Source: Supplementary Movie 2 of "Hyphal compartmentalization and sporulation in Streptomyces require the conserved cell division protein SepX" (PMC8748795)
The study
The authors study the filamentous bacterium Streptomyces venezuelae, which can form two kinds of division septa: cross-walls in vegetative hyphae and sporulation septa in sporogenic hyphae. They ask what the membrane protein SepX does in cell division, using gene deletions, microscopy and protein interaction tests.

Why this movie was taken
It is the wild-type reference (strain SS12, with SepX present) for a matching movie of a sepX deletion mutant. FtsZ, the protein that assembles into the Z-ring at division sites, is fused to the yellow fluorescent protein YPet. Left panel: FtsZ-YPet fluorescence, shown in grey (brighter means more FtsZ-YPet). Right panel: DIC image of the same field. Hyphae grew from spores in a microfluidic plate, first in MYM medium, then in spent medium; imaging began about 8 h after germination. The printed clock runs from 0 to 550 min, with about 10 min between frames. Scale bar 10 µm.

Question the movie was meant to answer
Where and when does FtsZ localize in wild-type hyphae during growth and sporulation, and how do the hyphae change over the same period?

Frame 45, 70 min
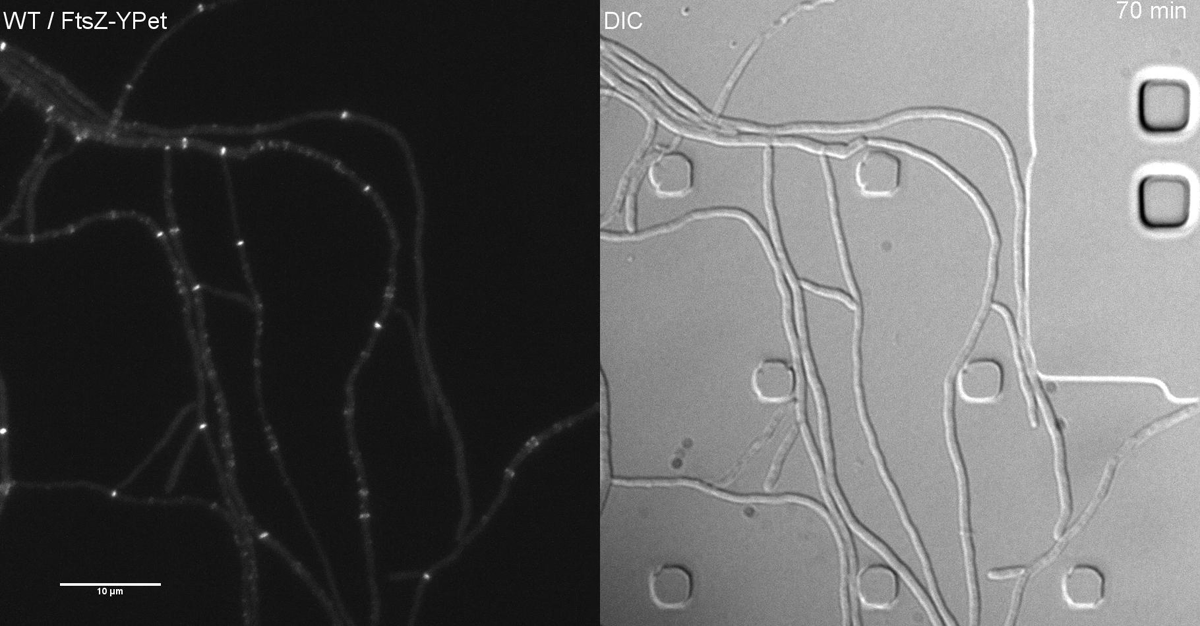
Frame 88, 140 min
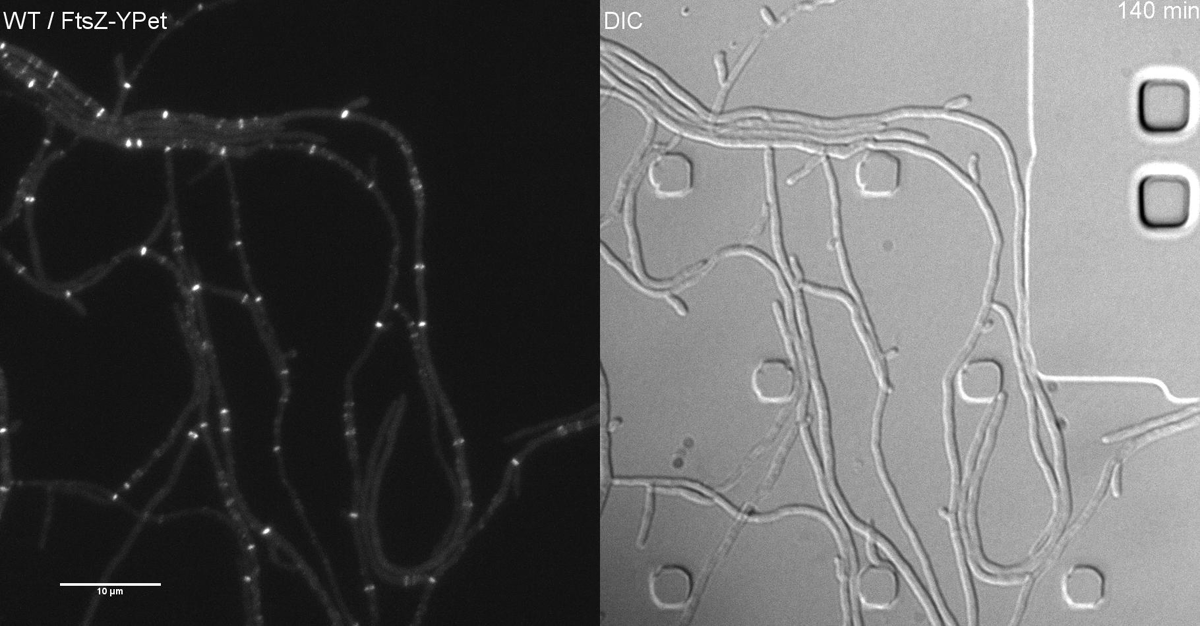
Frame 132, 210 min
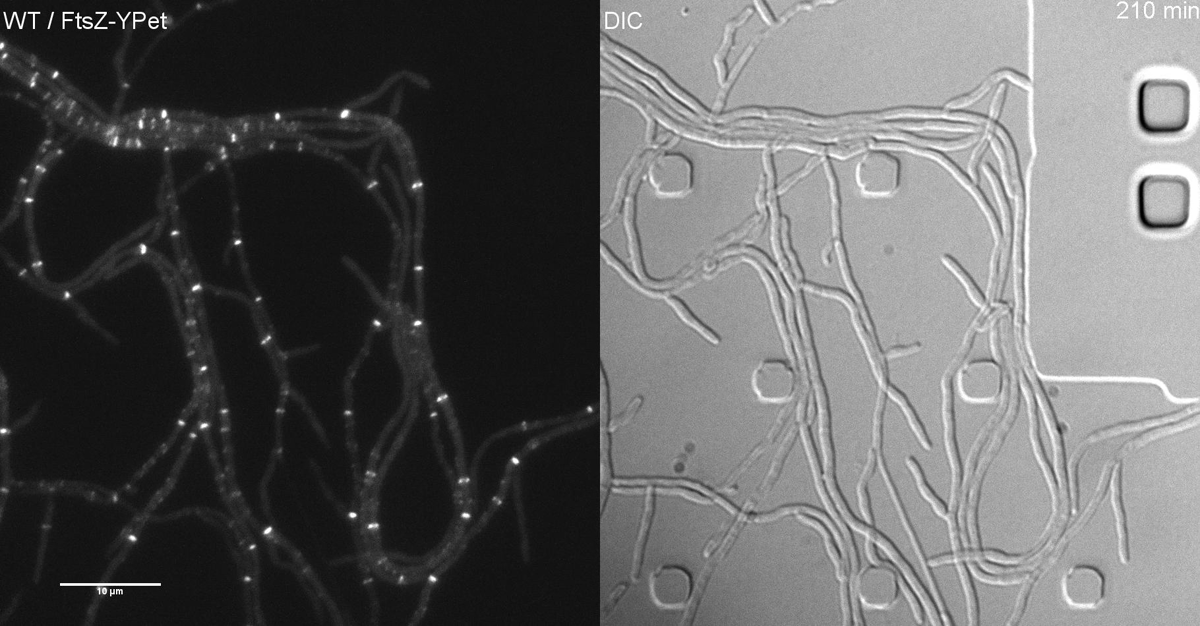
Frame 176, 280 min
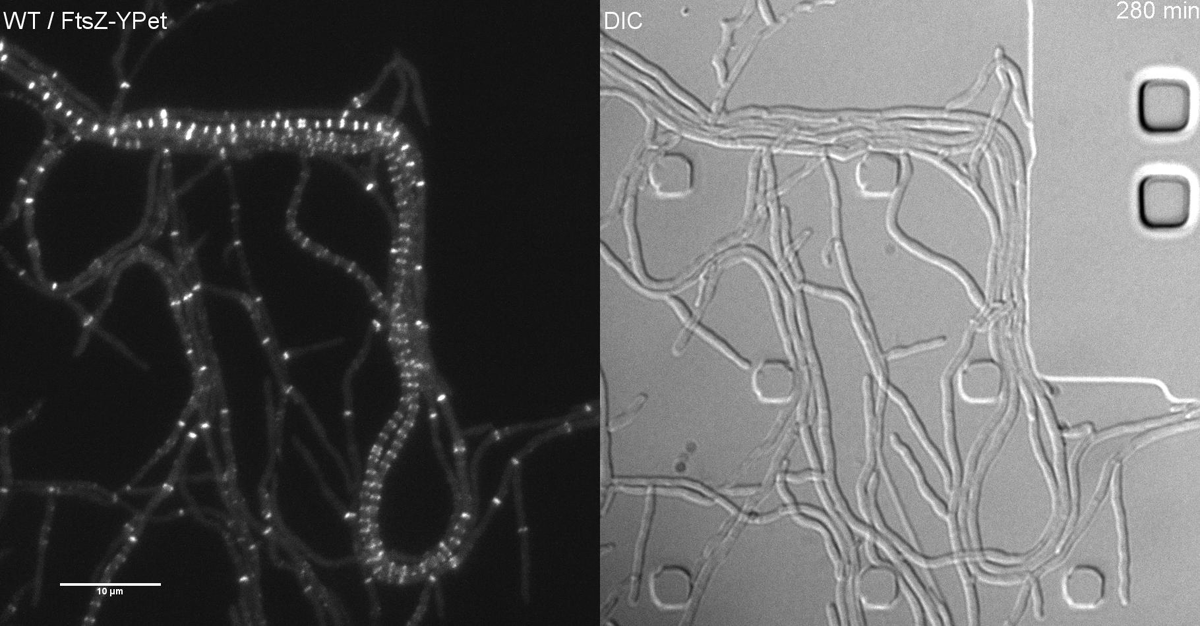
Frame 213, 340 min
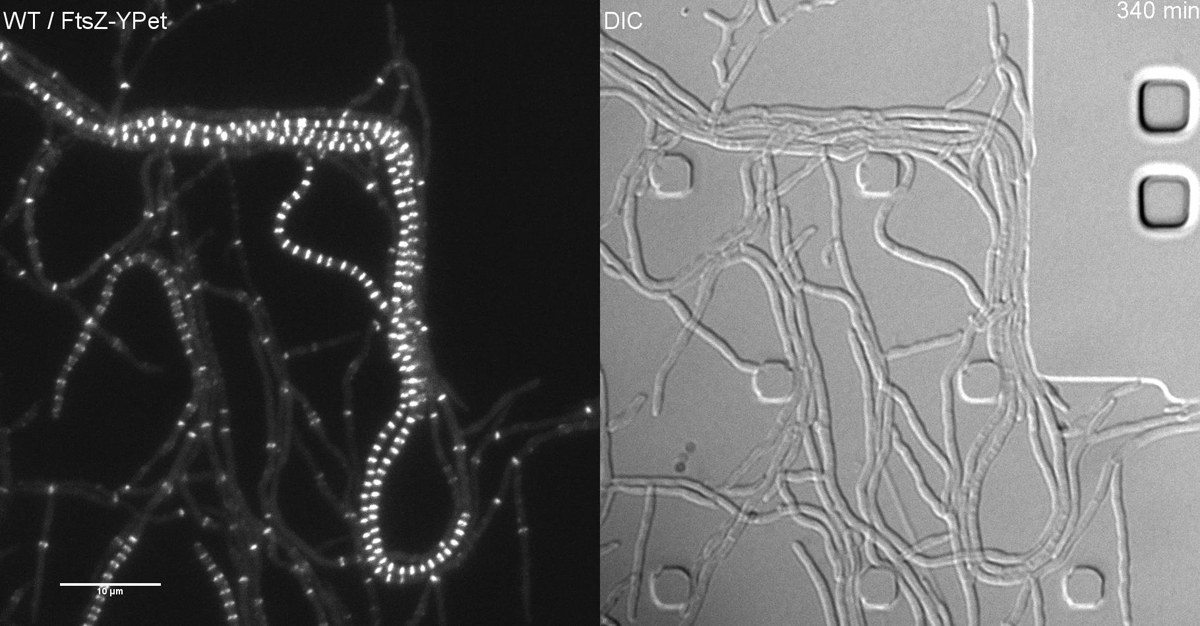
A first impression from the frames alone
Single vegetative rings stay at one site for hours, several times longer than sporulation rings. In the thin central hypha, FtsZ-YPet marks the same position in most sampled frames from 20 min to about 530 min, dimming late. A site on the curved hypha is marked from 0 min to at least about 300 min. Sporulation rungs in the winding hypha last about 130 min from positioning to dispersal. The notes reported only 30-170 min for vegetative rings. Inference: vegetative Z-rings may stay on or be rebuilt at finished cross-walls, or constriction may stall, so a vegetative ring need not mean active septation. The sporulation programme may add an active release step.

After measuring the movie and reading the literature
FtsZ can mark one vegetative site for hours
In growing Streptomyces filaments, about half of the FtsZ rings counted early in one movie (19 of 36) marked one spot for five hours or more, probably at a cross-wall, though whether the wall was finished and whether the FtsZ was still active were not tested.

What could not be tested comes first. These movies have no membrane dye, peptidoglycan label or bleaching test, so they cannot show that a septum is closed, that it has stopped growing, or that FtsZ there is exchanging. The sepX mutant movie, the natural negative control, gave only seven early candidates, and those inspected were artefacts or merged with ladders.

What is seen: in the thin central hypha a ring condenses at 20 min and is detected in all images to 550 min at the same place, bright until about 340 min and dim later. The curved-hypha ring is secure from 0 to about 300 min; then it becomes two foci beside a branch in a crowded area. Of 36 isolated condensed rings born by 150 min, before sporulation ladders, 19 lasted at least 300 min and 16 reached the last images, while 11 lasted only 20-70 min (counted). So a lasting and a transient class coexist. The wider count, 40 of 71 at least 200 min, includes some tracks at or near sporulating hyphae. Shifted positions scored 2.7% on average. Movie 1, also SepX-positive, repeats this: 84% of 194 early sites last at least 200 min.

The sporulation comparison does not hold as written. Time above half maximum is 170-185 min for rungs, 190 min for all 71 vegetative tracks, and 245 min only when long ones are selected. 25 of 40 rungs were still detected at the end. An active release step in sporulation is not supported.

My inference is that FtsZ stays at formed cross-walls. At the central site DIC turns from smooth to sharply broken at about 120 min and a branch grows beside it while FtsZ remains 430 min more; notches at other sites were judged by eye. SepX contrast persists at 4 of 6 old sites in Movie 1 and is lost at 2. Signal dips and rebounds at 11 of 38 sites, independently of the others, hinting at exchange; 27 of 38 do not. Stalled septation or a remnant of the extra tagged FtsZ copy remain live rivals.

The source paper plots ring lifetimes only in sporulation (Fig. 4; Supplementary Fig. 4), but calls vegetative Z-rings stable with SepX and SepX more lasting there. What is left as new is the duration at single vegetative sites. No opened paper gives it, though the search was narrow and the 2017 dynamin paper is unchecked. FRAP with a membrane dye or HADA pulse at old rings would decide.

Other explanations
1. Stalled or slow septation, septum not closed (about 20%). For: width stays about 5-6 px, though near the optical limit. Against: DIC discontinuity at the central site.
2. Inert YPet aggregate or remnant (about 15%). For: SS12 carries an extra ftsZ-ypet copy; no rebound at 27 of 38 sites; late dim spot in a pale hypha. Against: transverse shape, rebounds at 11 of 38.
3. Neighbouring hypha or wrong linking: excluded for the central site until about 540 min; not excluded for the curved site after about 300 min nor for every automatic track.
4. Drift, duplicates or global scaling: excluded as cause.
5. Active release step in sporulation: not supported; 170-185 min for rungs against 190 min for all vegetative tracks.

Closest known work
Nearest: PMC8748795 (source, passages opened): same movie; says vegetative Z-rings are stable with SepX and SepX more lasting at vegetative septa. Left as new: how long FtsZ stays at single vegetative sites, and that a short-lived and a lasting class coexist.
PMC7968930, SepH (passages opened): same strain SS12; its kymographs are of sporulation only; says cross-wall formation is poorly understood.
PMC11481543, CglA (passages opened): FtsZ-YPet time-lapse, sporulation only.
PMC2625393 (passages opened): S. coelicolor FtsZ imaging; no vegetative persistence found.
PMC4990651, PMC5680176 (abstracts only): cross-membranes; cross-wall function.
DynA/DynB PNAS 2017: not found by search, and the id tried was not readable; unchecked.

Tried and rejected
'Several times longer than rungs': rejected; 190 min for all vegetative tracks against 170-185. sepX mutant as negative control: unusable. Global focus or dimming: rejected. Jittered-image null gave long false tracks in dense ladders, so lifetimes there were not trusted. Masking in a check missed some late ladder areas, so counts were narrowed to rings born by 150 min. Ring width cannot test constriction at this resolution. Branch association: by eye only.

